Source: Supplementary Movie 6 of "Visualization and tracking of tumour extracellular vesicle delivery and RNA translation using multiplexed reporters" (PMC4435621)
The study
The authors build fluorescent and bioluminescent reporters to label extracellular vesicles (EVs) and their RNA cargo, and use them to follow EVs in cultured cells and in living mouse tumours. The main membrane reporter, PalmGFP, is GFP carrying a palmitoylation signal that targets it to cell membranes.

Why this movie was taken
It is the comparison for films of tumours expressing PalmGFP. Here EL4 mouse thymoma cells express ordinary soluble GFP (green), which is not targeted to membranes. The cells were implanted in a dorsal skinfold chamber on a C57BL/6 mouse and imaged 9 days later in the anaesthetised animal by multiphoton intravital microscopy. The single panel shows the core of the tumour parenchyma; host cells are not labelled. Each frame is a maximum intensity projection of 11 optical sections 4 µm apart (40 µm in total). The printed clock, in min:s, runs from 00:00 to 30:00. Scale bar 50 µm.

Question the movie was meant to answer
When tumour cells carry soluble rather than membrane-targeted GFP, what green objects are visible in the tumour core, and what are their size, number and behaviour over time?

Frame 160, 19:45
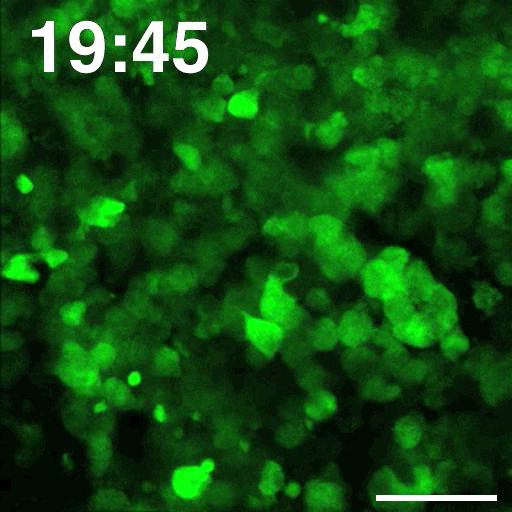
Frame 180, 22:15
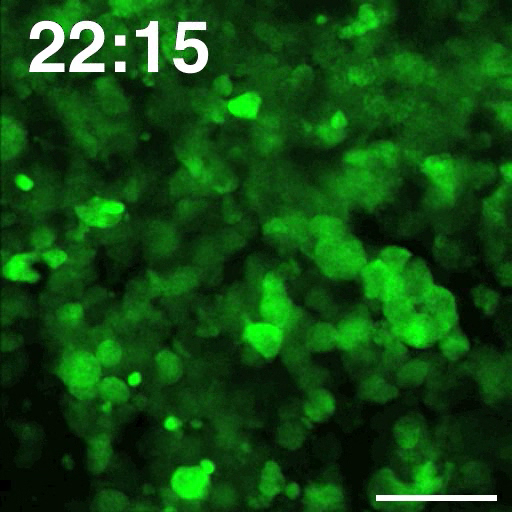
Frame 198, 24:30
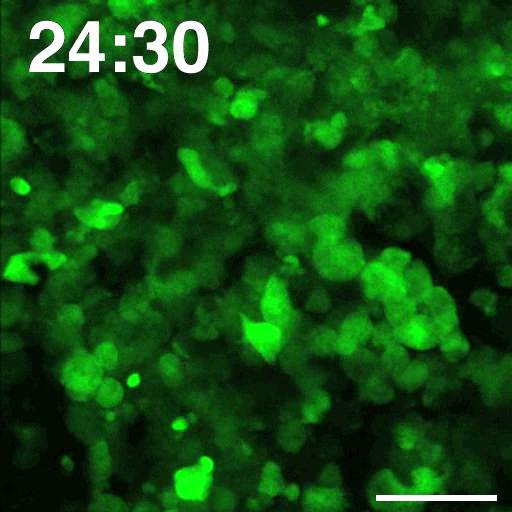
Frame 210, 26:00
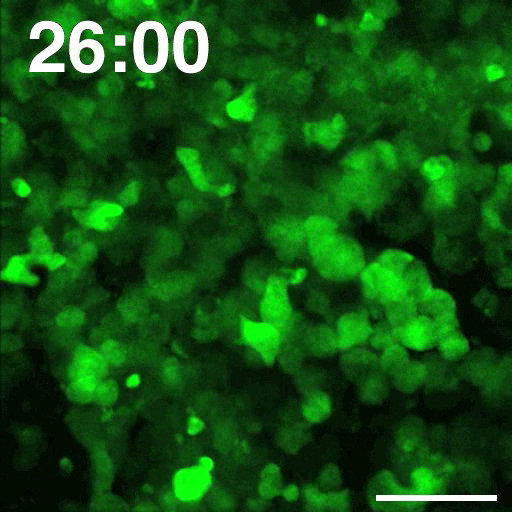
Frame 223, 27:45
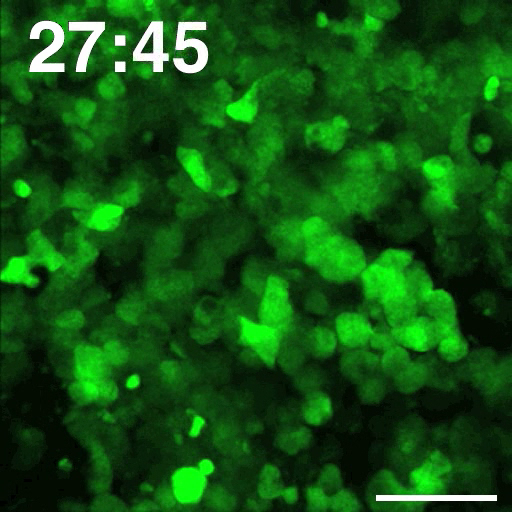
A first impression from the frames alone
A lymphoma cell forms a transient GFP-rimmed ring around a dark interior of about lymphocyte size. Seen: a ring of roughly 9 by 7 µm appears at the cell's tip at about 19:15-19:30, lasts to about 21:00, becomes a curved band, brightens into a hook and then a compact blob still joined to the cell (24:30-26:00), and is almost gone by 27:45. Established: soluble GFP should fill an ordinary bleb, and resting mouse lymphocytes are of roughly this size. Inference: a thin cytoplasmic sheet may have curled around an unlabelled object, such as a host immune cell, debris or a large fluid-filled cup, and then withdrawn. An EL4 cell transiently embracing an unlabelled cell would be an unexpected form of tumour-host contact. A large vacuole, or a second thin-rimmed cell crossing the imaged depth, would look similar.

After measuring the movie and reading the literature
Lymphoma cell briefly forms a green ring
In a living mouse tumour, one lymphoma cell tip briefly carried a ring that collapsed, was followed by a second flap and shrank to a bright knob; this looks more like ordinary membrane ruffling than like hugging another cell, but the cause was not tested.

One cell, at the top of the central cluster, makes one ring. The tests that would settle its cause (z-sections, actin marker, labelled host cells, fluid dye) cannot be run on this single-colour projection, so the ring is seen and its mechanism is inferred.

The tip first grows a ragged spike (frames 138-144), then a faint uneven patch over the later ring site (150-156). From 19:30 the edge brightens, and by 20:00 it is a closed-looking loop joined to the cell. It thickens to a crescent and collapses by 21:30-21:45. A second flap appears from about 23:15, curls to a hook, becomes a bright knob with a bridge (25:15-27:00) and fades. The ring covers about six to eight independent images, and drift is small. It ranks second of the 14 top hits in a ring search.

The proposed embrace of a lymphocyte is not supported. The outline is about 11 by 8 µm, but the dark part is only about 6 by 3-4 µm. It fills from 75 to 115 in about 45 s, although not smoothly and while the rim also brightens, so blur may contribute. One other cell in the movie cups a round, roughly 7 µm dark body, recognisable early and again through the second half with gaps. It suggests how a stable inclusion looks, though its identity is unknown.

The best reading, about 60%, is membrane ruffling. Ruffles in cultured cells collapse into very bright compact structures and unfurl again (PMC8042924), and unsealed cups fall back into the surface (PMC8355319). EL4 cells are motile and can extend a pseudopod in living mice (PMC5838227). Two measurements count against it: the site's summed signal more than doubles as the ring forms, and the final knob is brighter than the cell-body mean. Both would also fit a second small green object entering the projected depth (about 18%). A fluid-filled cup is about 10%, an embrace about 7%.

The passages read in the source paper do not report the event. It uses this movie to show absence of small vesicles and mentions objects up to 5 µm, likely apoptotic bodies; Figure 5d does not show it. Supplementary pages 2-9 were not opened. No clear repeat was found in the one testable movie, Movie 7, a weak test; Movie 2 cannot test it. This is one event in one cell, probably familiar behaviour, of low interest.

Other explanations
1. Separate thin-rimmed or small GFP cell, apoptotic body or GFP-loaded phagocyte crossing the 40 µm projection: about 18%. FOR: depth is hidden; signal rises in the site; the knob at 205-215 is partly apart from the cell and brighter than its mean. AGAINST: emergence, collapse and a second flap at one tip with a connecting bridge.
2. Fluid-capturing cup (macropinosome) or vacuole near the tip: about 10%. FOR: cup-like shape. AGAINST: no dark vacuole is followed into the cell. A cup that does not seal merges with the preferred explanation.
3. Embrace and release of an unlabelled host cell or debris: about 7%. FOR: ring shape; host cells are unlabelled; a deformable cell could be squeezed. AGAINST: small, deforming hole that fills quickly; no dark object before or after (though projection could hide one). Comparator, 1 other cell (y308, x210): it cups a round dark body of about 7 µm, recognisable at frames 1-13 and again from about 85 to 241 with dim or out-of-focus gaps. Its identity is unknown, and a released object need not look like a stable one, so this is suggestive only.
4. Pressure-driven bleb: about 3%. AGAINST: soluble GFP should fill it.
5. Drift, compression or display artefact: under 1%. Drift is under 1 px and the ring spans several independent time points.

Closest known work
Nearest: PMC8042924 (opened): Rac1-driven ruffles in RPE1 cells collapse into bright compact folds and unfurl again. Same: sheet, collapse to a bright knob, re-extension. Differs: cultured, optogenetically driven. Left as new: only a possible single instance in a lymphoma cell in a living tumour.
PMC8355319 (opened): curved ruffles collide and seal into macropinosomes; with PI3K inhibited, even spherical forms collapse back. Differs: cultured cells, membrane probe.
PMC5838227 (opened): EL4 cells in mouse colon vessels are motile, and one extends a pseudopod that touches another cell. Differs: intravascular; no ring or ruffle in the passages read.
PMC7057271 (opened): hepatocytes/hepatoma cells engulf live CD4+ T cells with lamellipodia or blebs, kept inside for over 22 h. Closest to the reader's idea; differs as a lasting capture.
PMC8325834 (opened at one passage): leukocyte engulfment by cell lines.
PMC4289068, PMC5481797, PMC9630563 (abstracts only): circular ruffles as actin waves; T cells listed among cells that do macropinocytosis.

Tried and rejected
Drift and duplicated frames: not the cause. Ring search: a check gave no output (probably timed out); a check worked, but apart from this event and one cell with a deforming hole its top hits were mostly gaps or bright cell interiors, so it gives no event rate. Upper-right patch near x350 y100: grainy, no clear ring. Movie 7 hits: gaps, small holes and scan stripes, no clear transient ring. The rim/centre ratio after frame 175 (for example 1.9 at 183, 2.5 at 215) and the footprint after about 185 are contaminated by the moving structure and neighbouring cells, so they were not used as ring evidence.

